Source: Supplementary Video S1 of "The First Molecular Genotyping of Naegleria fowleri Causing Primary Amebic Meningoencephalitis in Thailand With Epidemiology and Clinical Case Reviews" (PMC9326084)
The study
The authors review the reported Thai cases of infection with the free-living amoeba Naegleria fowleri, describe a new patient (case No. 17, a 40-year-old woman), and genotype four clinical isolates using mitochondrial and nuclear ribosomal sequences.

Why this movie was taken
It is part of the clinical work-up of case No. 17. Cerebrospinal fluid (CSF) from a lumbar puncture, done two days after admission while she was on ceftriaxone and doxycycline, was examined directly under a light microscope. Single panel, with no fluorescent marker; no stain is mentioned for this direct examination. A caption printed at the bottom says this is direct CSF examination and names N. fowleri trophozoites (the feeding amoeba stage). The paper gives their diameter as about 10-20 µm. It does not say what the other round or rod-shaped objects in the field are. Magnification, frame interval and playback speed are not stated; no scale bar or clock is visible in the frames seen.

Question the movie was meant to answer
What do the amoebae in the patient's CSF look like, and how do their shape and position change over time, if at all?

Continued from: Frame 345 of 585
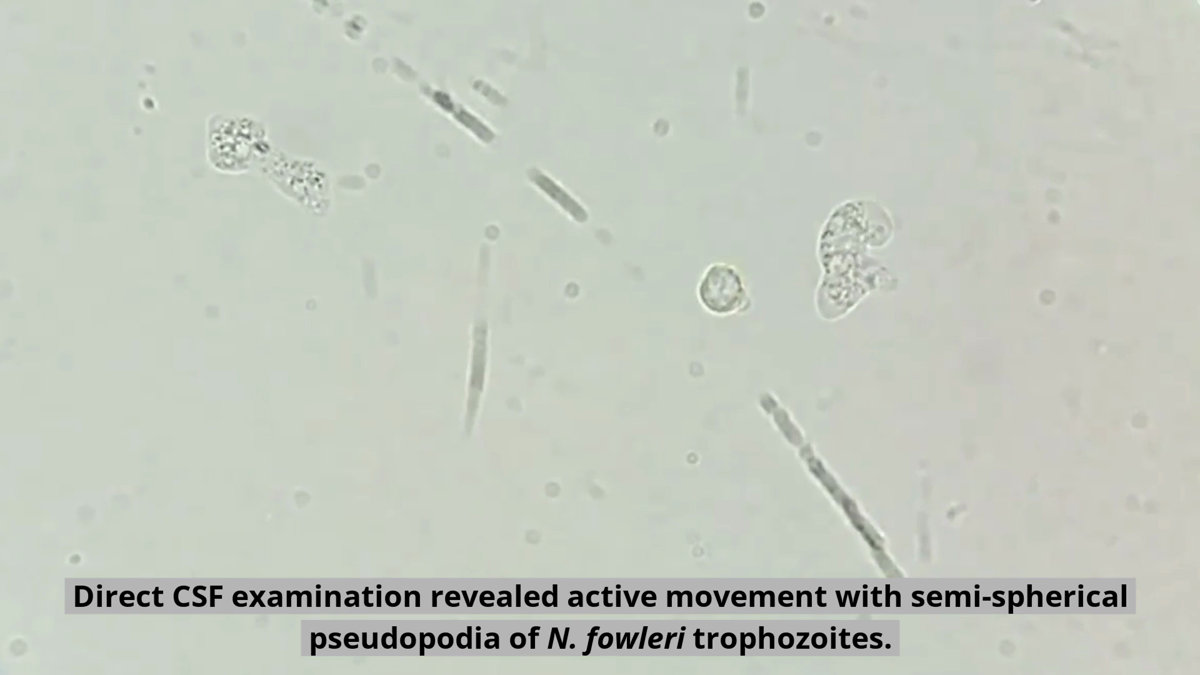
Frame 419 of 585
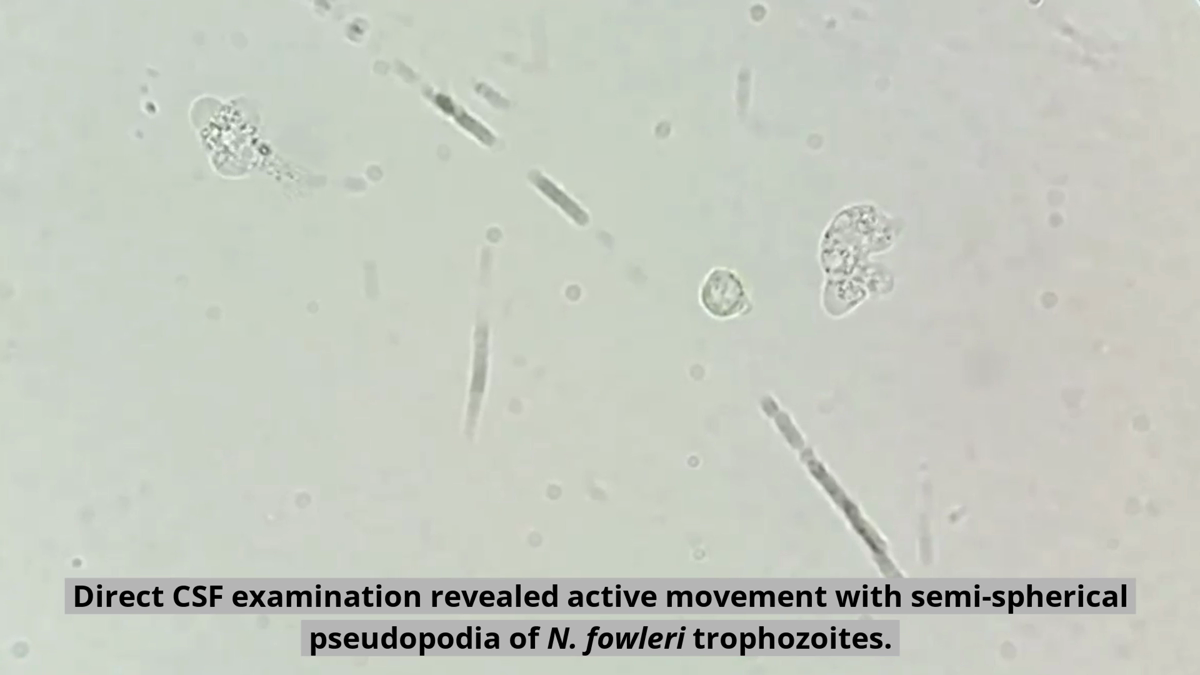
The trophozoite farther from the round cell completes most of its cytoplasm transfer. Its former granular body empties progressively through the neck and collapses to a thin, trailing strand, while the front broadens and sends out clear, semi-spherical lobes in several directions: first one at the leading side, then others as the tail thins. The leading edge gains more than a quarter of the cell's starting length. Rear contraction is probably squeezing endoplasm forward, and successive weak points in the front cortex let it bulge. Nearly the whole cell contents now lie beyond their starting place relative to fixed debris, so this is crawling, not just protrusion. The dark knob still hasn't moved, favouring material fixed to the glass.

The other trophozoite reshapes with little net travel. Granules fill its curled hemisphere, whose clear rim narrows and tip turns ragged, suggesting that this pseudopod has stalled. The lobe nearest the round cell goes on shrinking: its edge retreats by about a twentieth of the cell's length, and its granules draw back still further, leaving a wider clear cap. Here a clear cap marks a withdrawing end, not an advancing one. The far stub persists as a small rounded knob, so its retraction is incomplete.

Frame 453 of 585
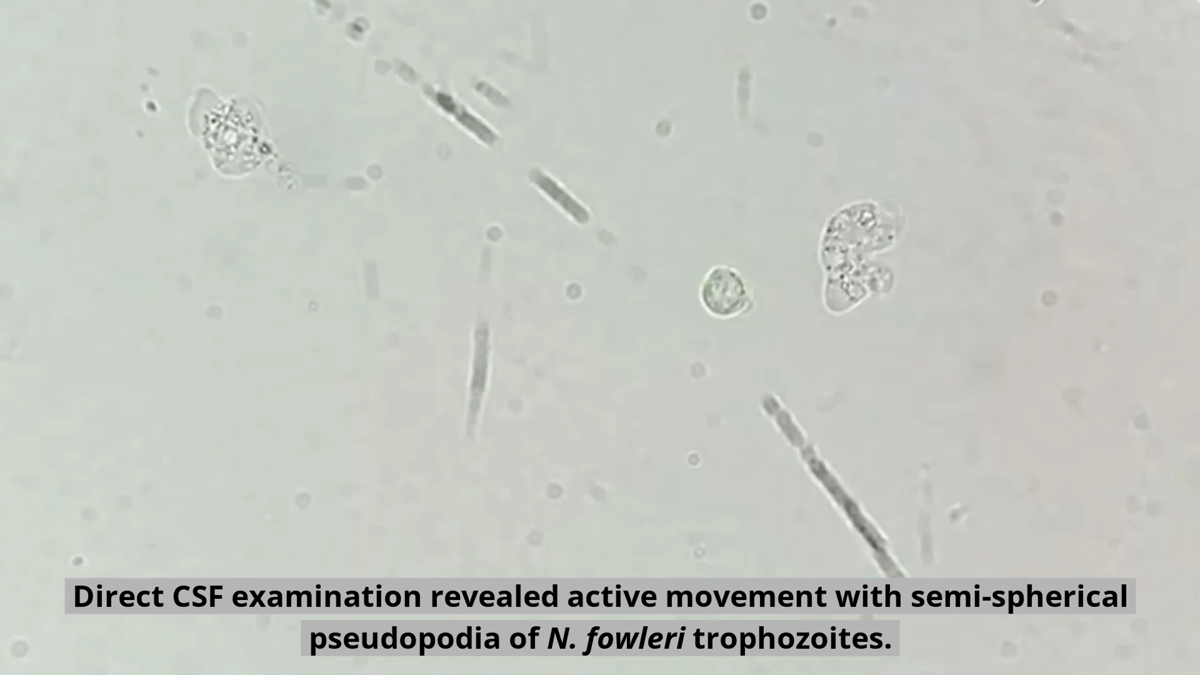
The trophozoite farther from the round cell finishes drawing in its rear rather than gaining ground. Its trailing strand shortens gradually to a small granular remnant just behind the dark knob, while the front edge barely advances against fixed debris. Actomyosin contraction and release of adhesion probably let the tail come in, although some of the strand could be residue left on the glass. Its several clear lobes consolidate: the side bulges merge into a more compact granular body, and a clear cap persists at the leading side, becoming more angular. One front may therefore be outlasting its competitors. A pale round area shows in the granular mass, but without stain I can't tell nucleus from vacuole.

The other trophozoite changes its pseudopods without travelling. A smoother, wider clear rim forms beyond the granules of its curled lobe, so that lobe had probably paused rather than stalled for good, as I had suggested. The far stub remains a small rounded knob, and the near lobe's edge hardly moves.

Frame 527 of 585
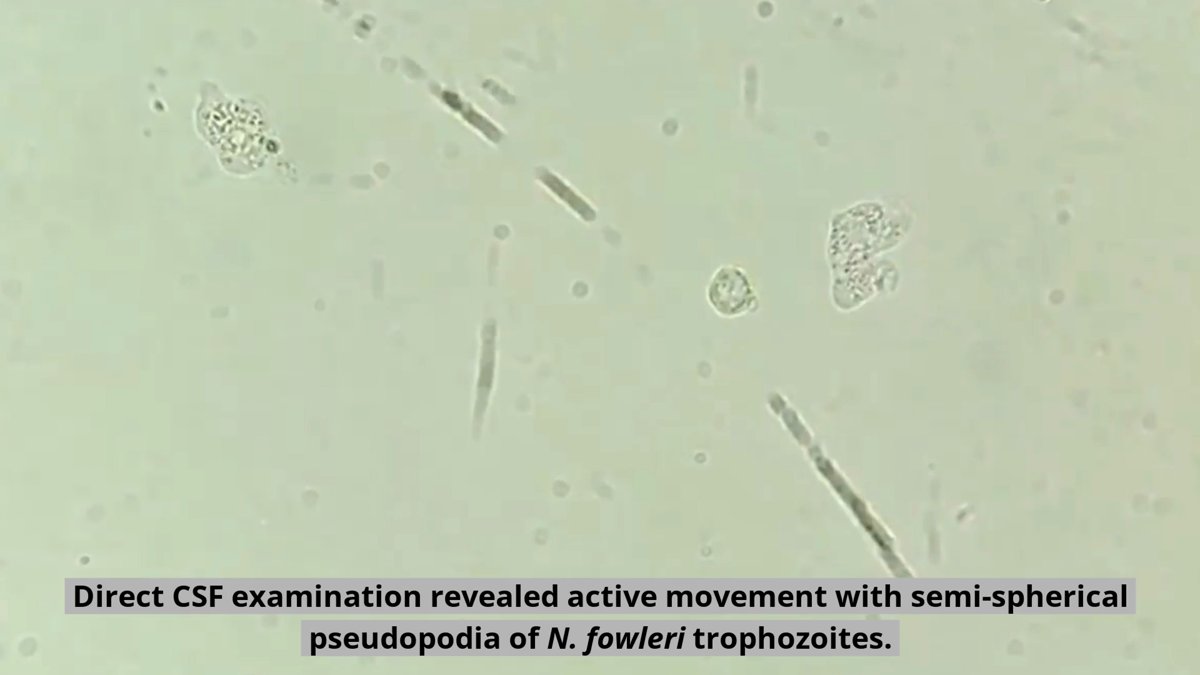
The trophozoite farther from the round cell creeps forward a little more and then stops. In the first half of the interval its leading edge gains about a twentieth of the cell's length, while the rounded clear cap narrows into a pointed tip; after that the edge holds its place. Granules spread into part of the clear band behind the tip. This resembles a pseudopod maturing as endoplasm catches up and pressure or actin assembly at the tip runs down, although focus changes could exaggerate the filling. The trailing remnant shortens slightly and the fixed dark knob stays beside it.

The trophozoite beside the round cell hardly changes. The lobe nearest the round cell finishes its slow withdrawal, moving only slightly, and keeps a broad clear cap beside its granules. Its granules shift along one side of the lobe without filling the cap, so the organelle-free zone is stable even though this end is not advancing. The curled lobe keeps a faint clear margin, and the small stub persists, so no front dominates. Neither cell rounds up or bursts.

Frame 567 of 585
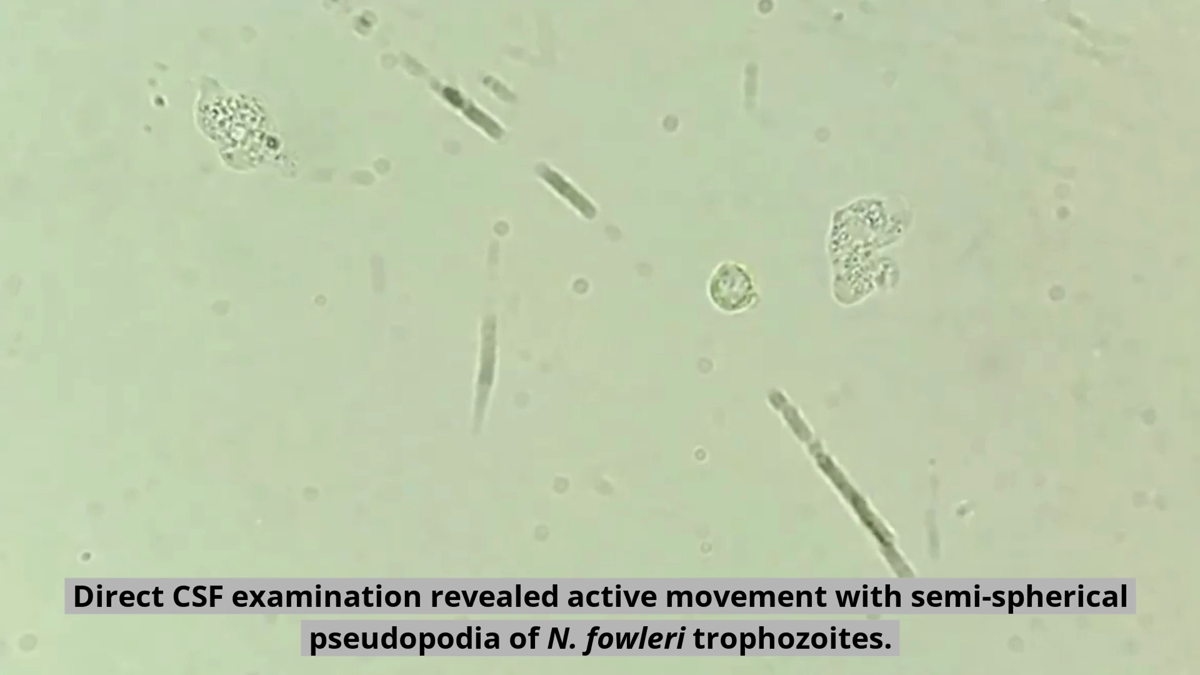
Both trophozoites remain spread and lobed without crawling, so the pause continues. Once the slight drift shared with the rods and round cell is discounted, neither front advances. In the amoeba farther from the round cell, the small clear tip persists at the leading end. A smooth, granule-poor bulge on its side looks somewhat clearer, perhaps because cortical actin is holding organelles back there, but its edge barely moves and focus could contribute. The dark knob and trailing remnant stay put.

In the amoeba beside the round cell, the near lobe keeps its broad clear cap and the curled lobe its faint clear margin. The stub looks more ragged and less rounded, possibly through slow retraction, though this is near the limit of detection.

The round cell carries a small bleb or attached particle that neither grows nor fills, unlike the amoebae's pseudopodia, which again mildly favours a host cell. Pausing after a bout of crawling fits intermittent motility; it is not evidence of drug damage.

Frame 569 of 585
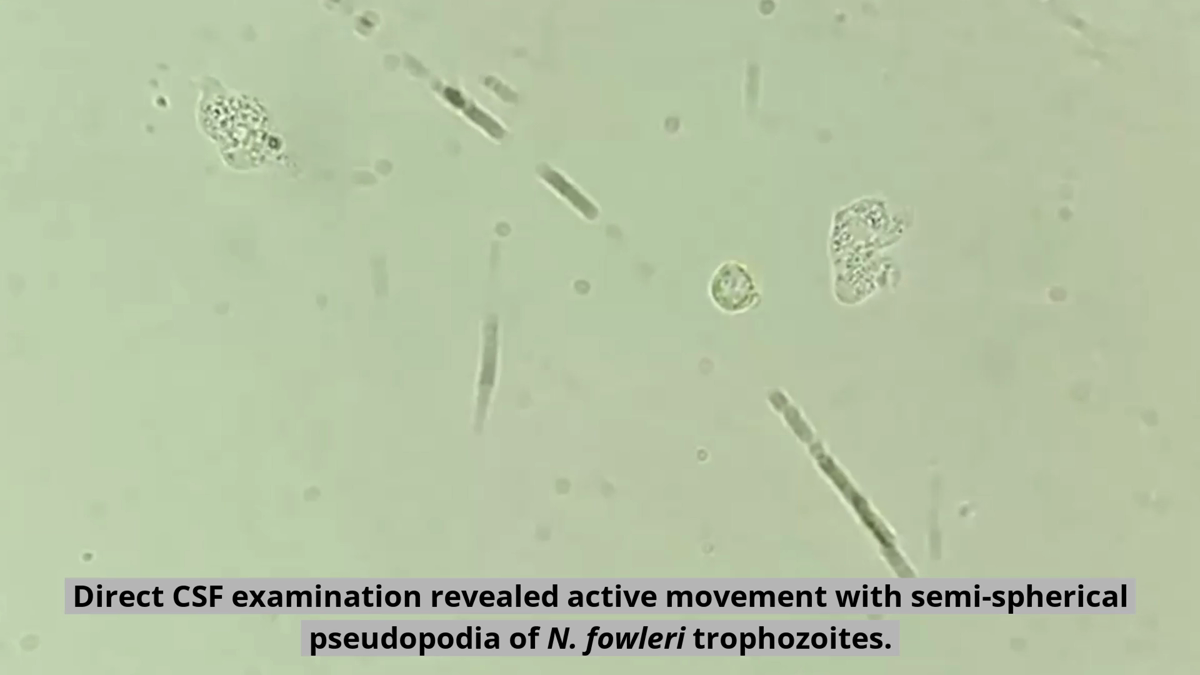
Neither trophozoite reshapes or travels over these two frames; both shift slightly with the rods and round cell, so the preparation moved, not the cells. So short a step cannot show whether the pause is ending.

The amoeba farther from the round cell keeps its granular body, small clear leading tip and dark knob. Its granule-poor side bulge and trailing remnant look fainter within these two frames, while small particles across the field also change contrast, so a focus or sharpness change explains this better than cytoplasm filling the bulge or the tail coming in. That weakens my earlier suggestion that the bulge had cleared because cortical actin was excluding organelles.

The other amoeba keeps the clear cap on its near lobe, its curled lobe and its ragged stub, with no further retraction. Both cells stay spread and lobed, so they are probably still attached to the glass.

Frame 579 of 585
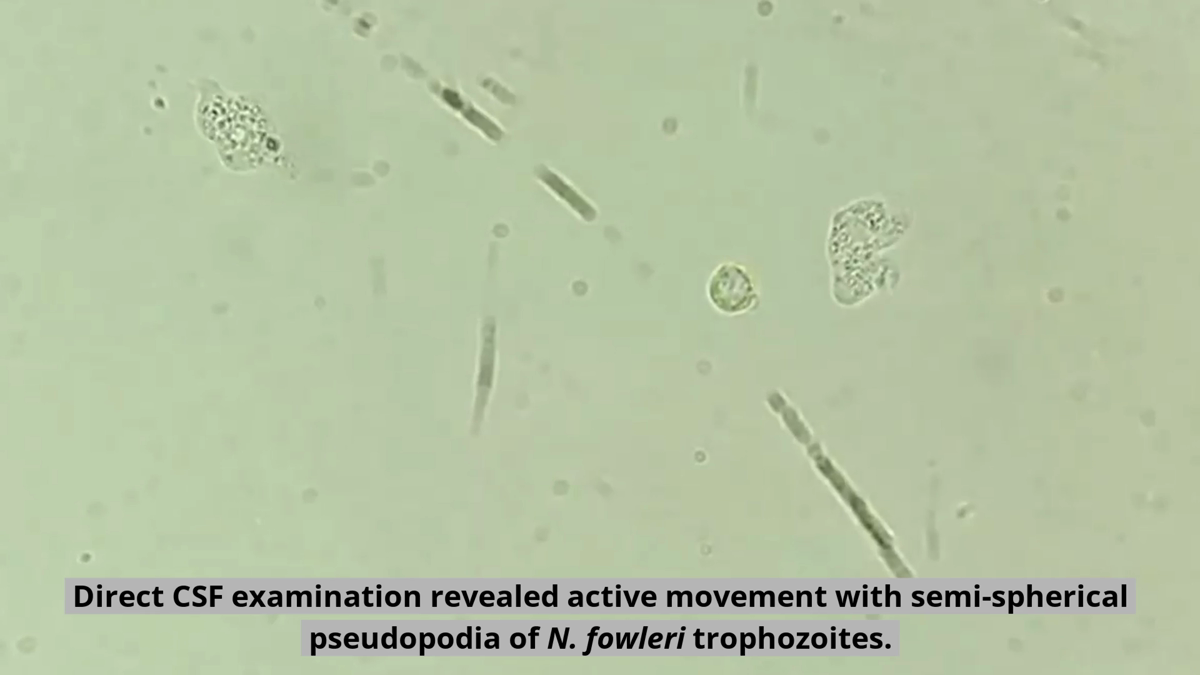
Both trophozoites are still paused: neither reshapes nor gains ground over these ten frames, and their small shift is shared with the rods and round cell. In the amoeba farther from the round cell, the clear leading tip and dark knob hold their places. Its trailing remnant, faint a moment ago, is discernible again without having moved, which supports focus rather than tail retraction as the reason it dimmed. A pale round area in its granular body looks better defined, but it could be the nucleus or a vacuole, and sharpness alone could explain the change.

The other amoeba keeps the clear cap on its near lobe, its curled lobe and its ragged stub, so the slow retraction I suggested for that stub gains no support. Both cells remain spread and lobed, probably because cortical actin and adhesion hold their shape between bursts. The round cell again sends out no lobe, in keeping with a host cell.

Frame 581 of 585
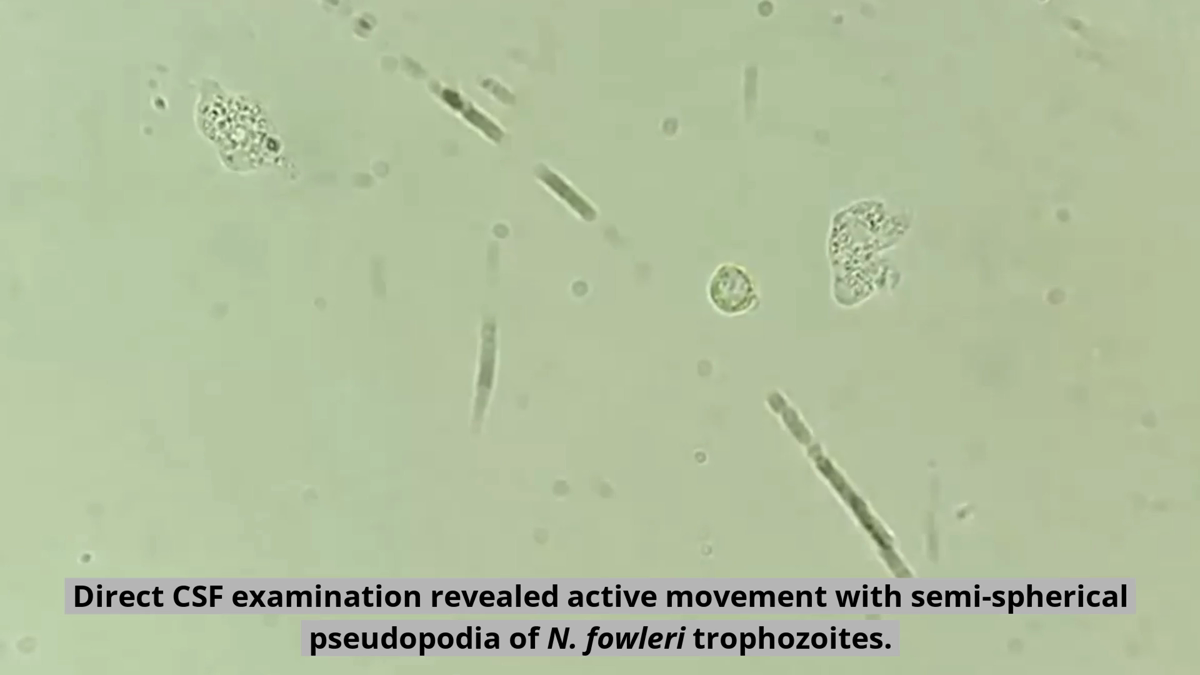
Neither trophozoite reshapes or travels over these two frames, and both keep their spacing from the round cell and rods. So short a step neither extends the pause meaningfully nor shows that it is ending; an abrupt bulge like the earlier flank pseudopod could still follow.

The amoeba farther from the round cell keeps its clear leading tip, dark knob and faint trailing remnant. The pale round area in its granular body stays the same size, so there is no sign of a contractile vacuole filling or emptying, though a slow cycle would not show here. The other amoeba keeps the clear cap on its near lobe, its curled lobe and its ragged stub. Both remain spread, so cortical actin and adhesion are probably still holding their shape.

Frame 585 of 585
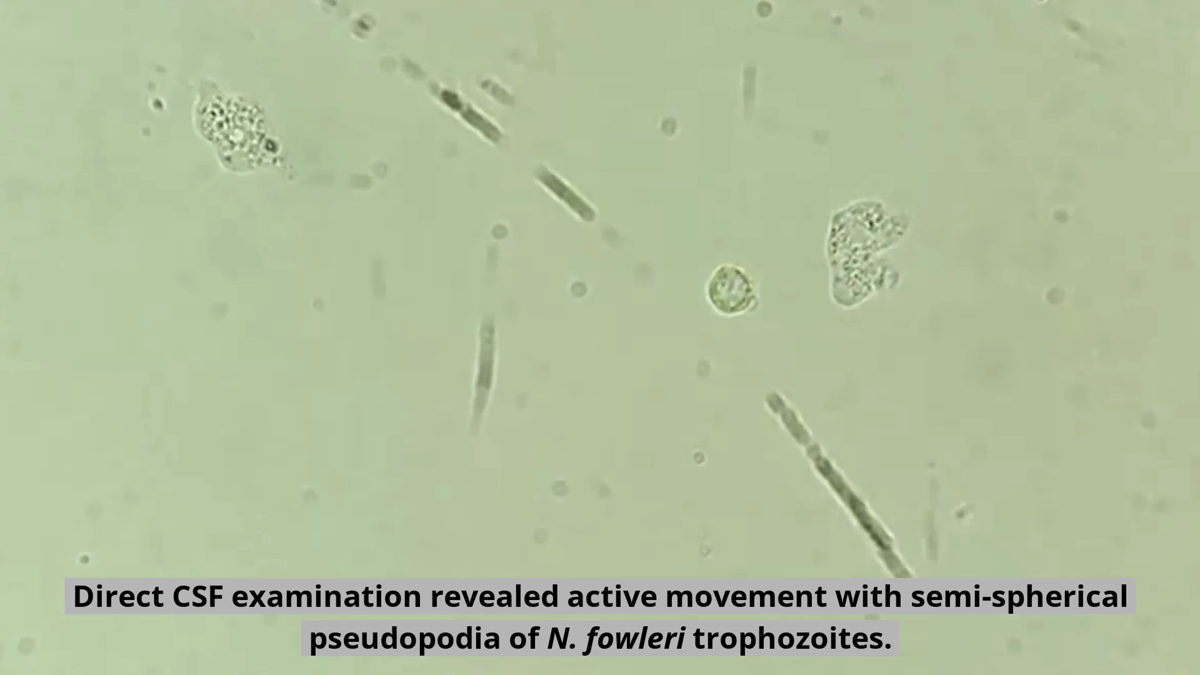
The movie ends with both trophozoites paused. Over these last four frames neither reshapes nor gains ground, and their tiny shift is shared with the rods and round cell. In the amoeba farther from the round cell, the leading tip, dark knob and trailing remnant hold their places, and the pale round area keeps its size. The other amoeba keeps the clear cap on its near lobe, its curled lobe and its ragged stub.

Across the whole movie, the first amoeba crawled by pouring nearly all its cytoplasm through a narrow neck into a new front. The second sent out a flank pseudopod and drew back both of its original ends, with little net travel. The caption's active movement is therefore borne out, but as bursts between pauses, probably driven by internal pressure and local changes in cortical actin. These cells were motile in CSF taken during antibacterial treatment, though without a time scale or untreated comparison, the movie cannot show whether the drugs slowed them.

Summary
*Naegleria fowleri* trophozoites moved in bursts separated by pauses. From other work, the relative *N. gruberi* crawls with both actin-filled pseudopods and membrane blebs (PMC12687775), and Naegleria has contractile actin-myosin networks (PMC12139777); none of these is labelled here. Times are frame numbers because the real interval is unknown.

Through about frame 105, both amoebae stayed spread and lobed without travelling, although the one beside the round cell slowly drew in its far clear lobe. By frame 147, the other amoeba pushed a small lobe past a dark knob at its narrow end. A pale, granule-free crescent then appeared suddenly ahead of it (155-165) and grew into a clear hemisphere by 197. Granular cytoplasm poured through a thin neck into this lobe (271-419). By 419 nearly all the cell lay beyond its starting place, and by 453 its rear had shortened to a small remnant. Its front crept on a little until about 500.

The amoeba beside the round cell bulged from its flank at about 220-226, then curled this new lobe over a shrinking far arm by 345. The lobe nearest the round cell withdrew steadily from about 210 to 500, by nearly a fifth of the cell's length. After about 500 neither cell gained measurable ground; both stayed spread to 585.

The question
The movie partly answers the question. The amoebae are irregular, granular cells with clear, granule-free lobes, and their shapes change by pseudopod growth, cytoplasmic flow and retraction of older parts. Frames 1-105 show little change, 147-345 show protrusion and transfer of contents, and 345-500 show completed crawling by one cell. Its body moved most of a cell length relative to the rods. The other changed shape strongly, but its centre moved only about a sixth of its length. Frames 500-585 show a pause in travel. The caption's "active movement with semi-spherical pseudopodia" is supported, but speed, true size, nuclear identity and drug effects cannot be judged without a time scale, scale bar, stain or untreated comparison.

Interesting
First, one amoeba passed almost all its contents through a narrow neck beside a dark knob that stayed fixed relative to the rods throughout. The knob may be stuck material or a local adhesion that constrains the cell. The fixed position is clear; its role is a guess. Adhesion-sensitive imaging and passage through microfabricated constrictions could test this.

Second, both amoebae began their main protrusions with a pale bulge that appeared within a few frames and filled with granules later (155-165 and 220-250), as a bleb would. In one, the bulge came from the flank rather than from either existing clear cap. I'm confident of the sites and the suddenness, but these are two events. Live actin and membrane reporters could show whether the membrane leaves the cortex first or actin assembly pushes it.

Third, clear caps did not mark the front in the amoeba beside the round cell. Its far cap was lost, while its near lobe kept a broad clear cap as it withdrew (210-500) and then stood still. Organelle exclusion may therefore be separable from protrusion. Confidence is moderate because focus varied. Three-dimensional imaging with actin and organelle labels would test it.

